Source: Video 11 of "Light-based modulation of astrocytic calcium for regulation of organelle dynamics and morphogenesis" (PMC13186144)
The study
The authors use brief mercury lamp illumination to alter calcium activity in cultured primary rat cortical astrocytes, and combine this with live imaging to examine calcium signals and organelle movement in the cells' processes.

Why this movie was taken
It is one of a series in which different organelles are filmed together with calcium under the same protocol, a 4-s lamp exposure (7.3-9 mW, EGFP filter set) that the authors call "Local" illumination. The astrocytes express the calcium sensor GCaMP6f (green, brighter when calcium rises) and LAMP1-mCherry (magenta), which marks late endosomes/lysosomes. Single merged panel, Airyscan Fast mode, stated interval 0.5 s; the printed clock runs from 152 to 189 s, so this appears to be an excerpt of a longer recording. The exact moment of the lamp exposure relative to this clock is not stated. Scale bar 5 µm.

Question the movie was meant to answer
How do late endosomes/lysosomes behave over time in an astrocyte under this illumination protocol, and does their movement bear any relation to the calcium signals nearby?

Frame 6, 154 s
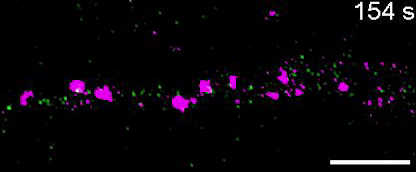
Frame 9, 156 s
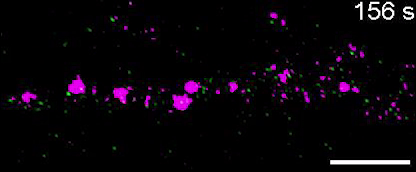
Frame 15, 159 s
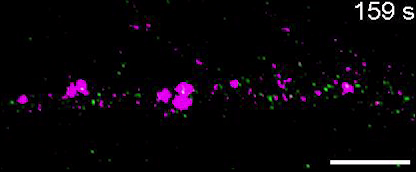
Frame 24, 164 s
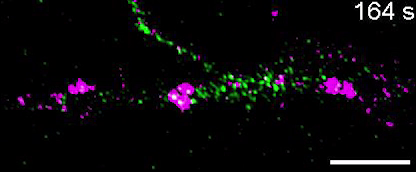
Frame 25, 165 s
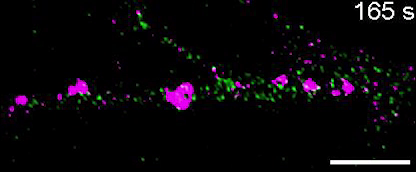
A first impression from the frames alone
A lysosome that docked before the calcium peak undocks and reverses direction right after it. The notes do not join these two halves. The lysosome that leaves its first partner at about 154 s runs some 6 µm toward the close pair and docks by 160 s. It stays there about 8 s, through the first calcium event at 164 s. In the first image after the process-wide GCaMP6f peak (frame 31), the member on the side it arrived from comes off the pair. It then drifts back the way it came, about 3 µm by 180 s. This is probably one organelle reversing. A calcium-sensitive tether or motor adaptor could be involved (inference). This is one event and could be coincidence. Identity is continuous up to about 172 s, but the long-range runner then squeezes in and organelles could be exchanged. The first 0.7 µm of the reversal comes before that contact.

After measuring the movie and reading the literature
Docked lysosome backs away during a calcium wave
In one astrocyte process, one lysosome-like organelle joined two others, sat beside them for about 7-8 s, then came off and moved back the way it came as a calcium wave passed, but the loosening began before the wave peaked and tests for a link to calcium found none.

The proposed link to calcium failed the tests that could be run, though those tests are weak. Among six automated separations of LAMP1 bodies in this movie, none falls in frames 30-32 and two fall in frames 28-34 (shuffle p=0.09). Large-body speed is not significantly higher around the peak (p=0.17), and in four movies there is no speed increase just after calcium peaks (4 of 4, p=0.26-0.91). The decisive experiments, many unselected processes with docking tracked in calcium-buffered or receptor-null cells, cannot be done here.

The movement itself is real, in one organelle. A LAMP1-positive body leaves a partner at frame 4, runs about 5.2 µm and joins a near-stationary pair by frames 16-17. It stays 7-8 s, through a first calcium rise at frame 24. The main wave peaks in frame 30; in frame 31 a body of similar size stands out on the side the first came from. It ends about 3.4 µm back by frame 53.

The timing is softer than described. The cluster's upper member shifts at frames 27-28, before the peak and during the calcium ramp, and the body is fully disconnected only at frame 33. After one 0.7 µm step it is still for about 2 s, creeps, meets a fast runner at frames 39-41, then steps again at frame 46 with calcium at baseline. Identity is uncertain after the runner. In favour of a link, frame 31 is the third-fastest frame for large bodies.

Separations without calcium are common: by eye, four of five separations or renewed runs lie outside the calcium episode, and one of five near the peak has a chance of about 0.2. No movie opened repeats the event clearly (0 of 5). The signaling-endosome movie has one look-alike with identity lost; in the LAMP1 control movie neither of two peaks is followed by a prompt departure.

The paper already plots the event: the Fig. 3M box covers this window and its kymograph matches mine by eye. The text speaks of accelerated motility, not undocking or reversal, and Figs S2, S3 and 6 do not align departures to peaks. The excerpt was chosen as a correlated window, so it is not an unbiased sample. Opposing motors alone produce runs, pauses and reversals (PMC10662051).

I conclude an ordinary pause and reversal (about 65%); calcium-assisted release is the main rival (about 23%). Cause, tether and motor switch are untested.

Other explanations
1. Calcium rise frees a paused lysosome, about 23%. For: loosening (f27-29) coincides with the calcium ramp; f31 ranks third in speed; the paper reports faster LAMP1 movement with local spikes and 1 nM glutamate, less after BAPTA or 2-APB (Figs S2, S3). Against: n=1; no release at f24; halting return; no post-peak speed increase in 4 of 4 movies.
2. Calcium-sensitive tether or adaptor switches direction, about 4%. Nothing in the pixels separates this from 1.
3. Mechanical push or local flow, about 5%. The incoming runner is at x=232 in f31 and reaches the cluster at f34-35, so it cannot start the departure; the lower member stays at x=181-183 around the departure, so no whole-process shift. Local flow not excluded.
4. Identity exchange before f34, about 3%. After the contact at f39-41 exchange cannot be excluded and applies to most of the return.
5. Bleed-through or clipping: rejected; the body stays apart in f33-37 as GCaMP falls to baseline.

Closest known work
Nearest: PMC13186144 (source, opened; Fig. 3M): plots and boxes this event, claims general acceleration with local calcium spikes. What is left as new is only the verbal description of docking, undocking and return, with onset before the peak.
PMC10662051 (opened in part): dynein/kinesin-3 vesicles run, pause and reverse without regulators; same behaviour, in vitro, no calcium.
PMC3709730 (opened in part): review of astrocyte vesicle mobility; calcium changes directional mobility in vesicle-specific ways (VGLUT1 up, ATP vesicles abolished); no reversal timed to a transient.
Search results only, not opened: PMC9452499 (ARL8 and bidirectional lysosome transport), PMC9670204 (JIP4-TRPML1-ALG2, calcium-driven lysosome clustering), PMC12896057 (nexilin, calcium-dependent endolysosomal fission).

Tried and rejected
Dropped or duplicated frames: none duplicated, clock regular at about 0.54 s. Whole-process shift: lower member fixed. Push by the runner: too far away at f31. Swap of members: areas argue against. Bleed-through: separation outlasts the green signal. Motility rise after calcium peaks: not found in 4 of 4 movies; the trackers differ (a check watershed gave a non-significant rise, a check components gave none), nearest-neighbour linking includes jitter, and movie scales other than the main one were not measured (this does not affect the shuffle p). Whole-frame red signal was not used, since it rises with green in v8 and v14. First v14 kymograph ran through the drawn box and was unusable there. v18 traces were diluted by panel graphics and later frames change, so it counts as no test.

